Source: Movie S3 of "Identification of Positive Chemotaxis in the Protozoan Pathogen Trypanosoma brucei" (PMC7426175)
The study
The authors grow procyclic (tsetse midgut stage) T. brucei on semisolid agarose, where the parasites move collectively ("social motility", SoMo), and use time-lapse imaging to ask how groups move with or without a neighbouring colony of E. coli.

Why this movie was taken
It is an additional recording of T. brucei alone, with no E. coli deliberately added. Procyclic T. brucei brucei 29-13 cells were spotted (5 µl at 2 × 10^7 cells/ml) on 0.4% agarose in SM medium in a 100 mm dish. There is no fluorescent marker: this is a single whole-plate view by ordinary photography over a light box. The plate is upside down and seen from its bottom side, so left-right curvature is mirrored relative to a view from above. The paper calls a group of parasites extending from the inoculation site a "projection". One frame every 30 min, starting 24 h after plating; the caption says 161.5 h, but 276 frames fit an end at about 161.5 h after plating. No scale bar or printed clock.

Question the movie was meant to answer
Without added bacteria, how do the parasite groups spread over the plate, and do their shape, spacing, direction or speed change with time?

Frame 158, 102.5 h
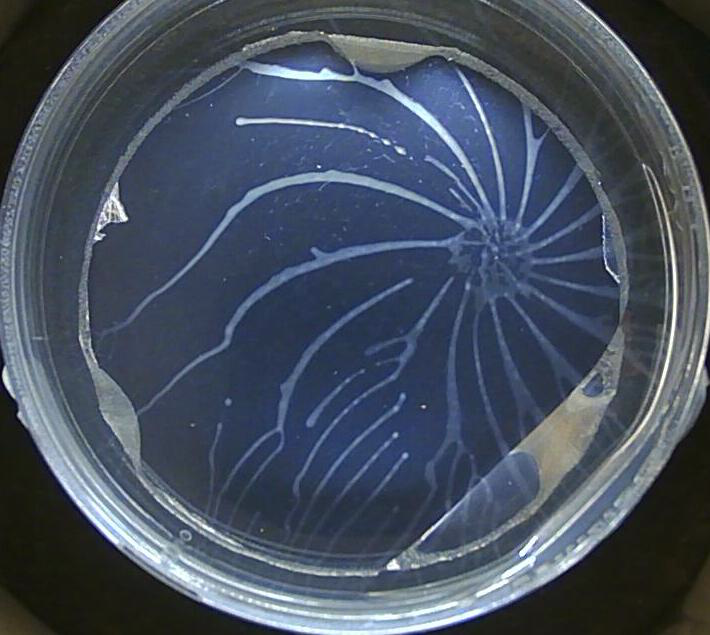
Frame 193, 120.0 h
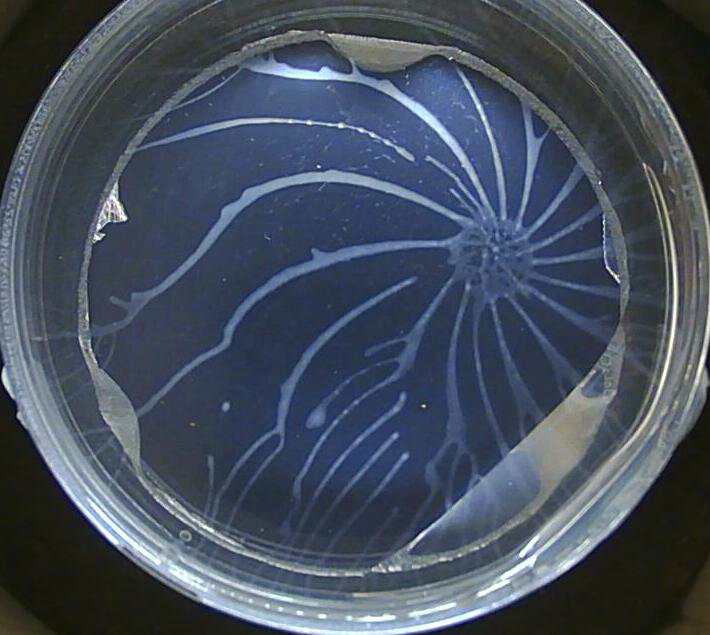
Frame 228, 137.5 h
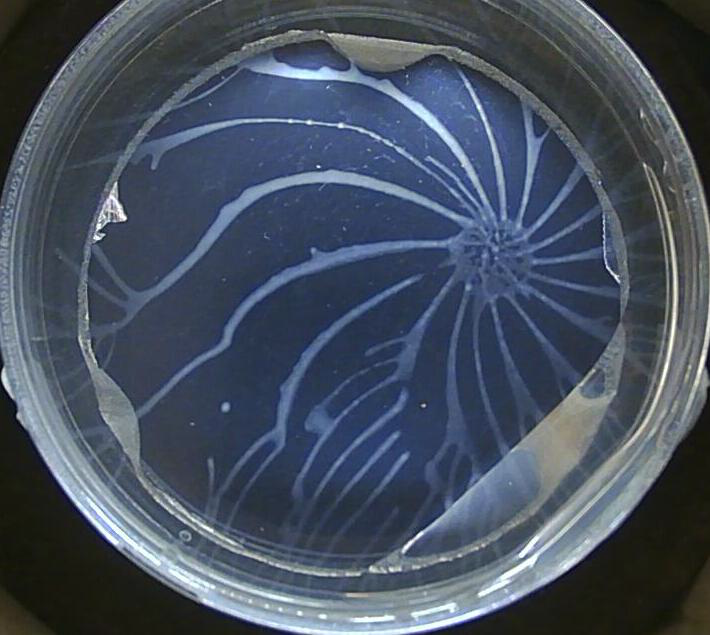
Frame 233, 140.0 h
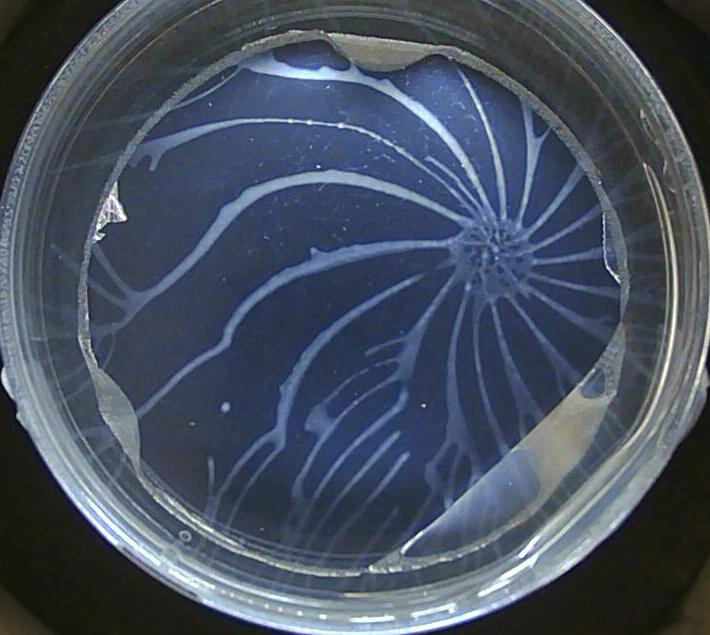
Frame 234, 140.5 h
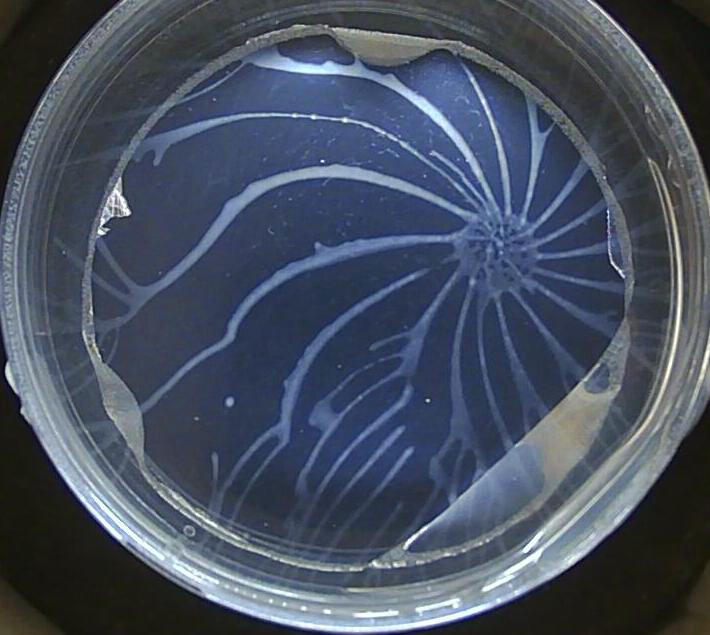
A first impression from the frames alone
Trails break into stationary beads that form one after another behind the front and persist for tens of hours. From about 94 h the tail of the advancing detached group becomes a string of beads. Individual beads keep their place while the front moves on, and new ones are left progressively farther out (by about 102, 110-114 and 120 h). The beads nearest the colony smooth back into a continuous strand by about 126-130 h, whereas the outer three remain to the end. A second group shows a similar beaded thread. This looks like a liquid thread breaking up, or cells gathering at fixed points, and it shows that some parasites stay behind while the group migrates. Which process acts is inference.

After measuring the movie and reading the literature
Parasite trails turn into rows of stationary beads
Hours after a group of trypanosomes has passed, its thin trail can swell into a row of fixed beads and, in the clearest case, pinch into separate islands like a breaking strip of liquid; what drives most of the beads is untested.

What is untested comes first: nothing in these movies shows film height, flow or single cells in a trail, so the cause of the beads is open.

The beads are real. Procyclic trypanosomes on soft agarose move in groups and leave trails. In Movie S3 the tail of one detached group becomes a string of bright beads. Registered kymographs show them at fixed places after the front has passed, from about 82 h, appearing broadly farther outward until after 110 h. The plate moved less than a pixel apart from one corrected jump. All 5 chosen threads show fixed bands, weakly in two. Inner beads fade but do not vanish; the outer three last to the end. The S3 trail mostly stays joined, so the reader's word 'break' is too strong here.

Movie S1 beads far more: 5 of 5 chosen projections, one of them broken throughout into islands. S4 has beaded thin threads by eye; S2 has none by eye, unmeasured.

Is it a liquid strip pinching? In S1 projection P1, yes as far as the pixels go: necks lose 19,686 units, beads gain 16,702, the total falls 5%, and the free end retracts and sheds drops. Elsewhere the tests mostly went against a general claim. This clear transfer occurs in 1 of 10 threads. In four, beads gain without clear neck loss, which fits local growth or gathering; in two of S3's threads necks drain but beads do not clearly gain. Spacing rises with width when plates are pooled, but not significantly within either plate, and the regular spacing is only modestly better than noise passed through similar peak picking. Marks already on the surface do not predict beads in 9 of 10 threads, but they do in one. Four of four tracked islands keep still while growing 34-45% in area, so living cells probably stay behind; that is inferred.

The paper prints the phenomenon several times. Rows of beads or blobs are visible in Fig. 1A and 1B, Fig. 2D, 2H and the 2K control, and Fig. 5B. I found no discussion: a search that did find 'width' found no bead, island, gap or clump. Figures, plots and tables concern branches, direction and tips. Passive liquid filaments on solids are known to bead, and a trypanosome model already assumes a fluid edge with surface tension. What remains new is modest: measured fixed positions and timing, and one projection in which necks visibly feed beads. Imaging cells and film height in a tail would decide the cause.

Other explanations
1. Local growth or gathering of cells at fixed points, without pinching: about 35% in general. For: 4 of 10 threads gain at beads with no clear neck loss; 4 of 4 tracked S1 islands stay fixed within about 0.5 px, and gain 34-45% in area from 108.5 to 185 h. Against: P1 necks empty and its ends retract. Living cells in beads are inferred. Pinching followed by growth is also possible.
2. Pinning on pre-existing surface marks: about 10% in general. For: faint marks under A beads 54, 69 and 119; significant match in S1 P3 (r = 0.47, p = 0.01). Against: no significant match in 9 of 10 threads (A r = -0.01), with pre-arrival profiles in S3 reproducible (0.91-0.97). One p of 0.01 among ten tests is weak.
3. Failed side branches or inhibition by neighbours: about 5%. Branching from a side is seen at 75-79 h, but most beads did not grow sideways.
4. Optical, compression or drift artefact: <2%. Beads occur in three recordings and in printed photographs of other plates.
5. Bacterial contamination of the trails: about 2-3%. E. coli-filled trails look bright white in S2 and S4; not seen in S3.
A plate-wide change such as wetness may underlie the late rise in S1 P3-P5 at about 160-185 h; untested.

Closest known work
Nearest: PMC7426175 (opened), the source: same movies, beaded trails printed in Figs 1, 2 and 5. Left as new: only the measurement of fixed positions, timing and, in one projection, transfer from necks to beads.
Nearest mechanism: PMC8046813 (opened by word search): passive liquid filaments on a solid break into drops by Plateau-Rayleigh instability competing with dewetting; no cells.
PMC13489481 (opened by word search): agent model of T. brucei colonies with a fluid boundary held by surface tension; no beading passage found.
PMC7987620 (opened by word search): thin fluid collectives of T. brucei, fingering and receding troughs; no beading found.
PMC2813273, PMC4214818 (opened, word search, no match), PMC8807625 (opened, only bead reagents) and PMC11653114 (opened, only inoculum droplets): social motility papers; no trail beading found. One empty search proved unreliable, so absence is provisional.
PMC5658407 (not opened): pearls shed from running drops. PMC4616241 (not opened): surface tension in B. subtilis swarms.

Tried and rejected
Drift and splices: one jump, corrected. Beads moving with the group: rejected by kymographs. Pre-existing marks as the general cause: no match in 9 of 10 threads; one match in P3. Fixed lag behind the front: rejected. General transfer from necks to beads: clear in 1 of 10. Spacing-width scaling: fails within each plate. Gap regularity as evidence: weak against noise nulls. S2 tracks and S4 q2/q3 tracks missed the streams, and S4 shifts at about 136 h; numbers not used. One S1 island match at frame 150 picked a neighbour twice; discarded.

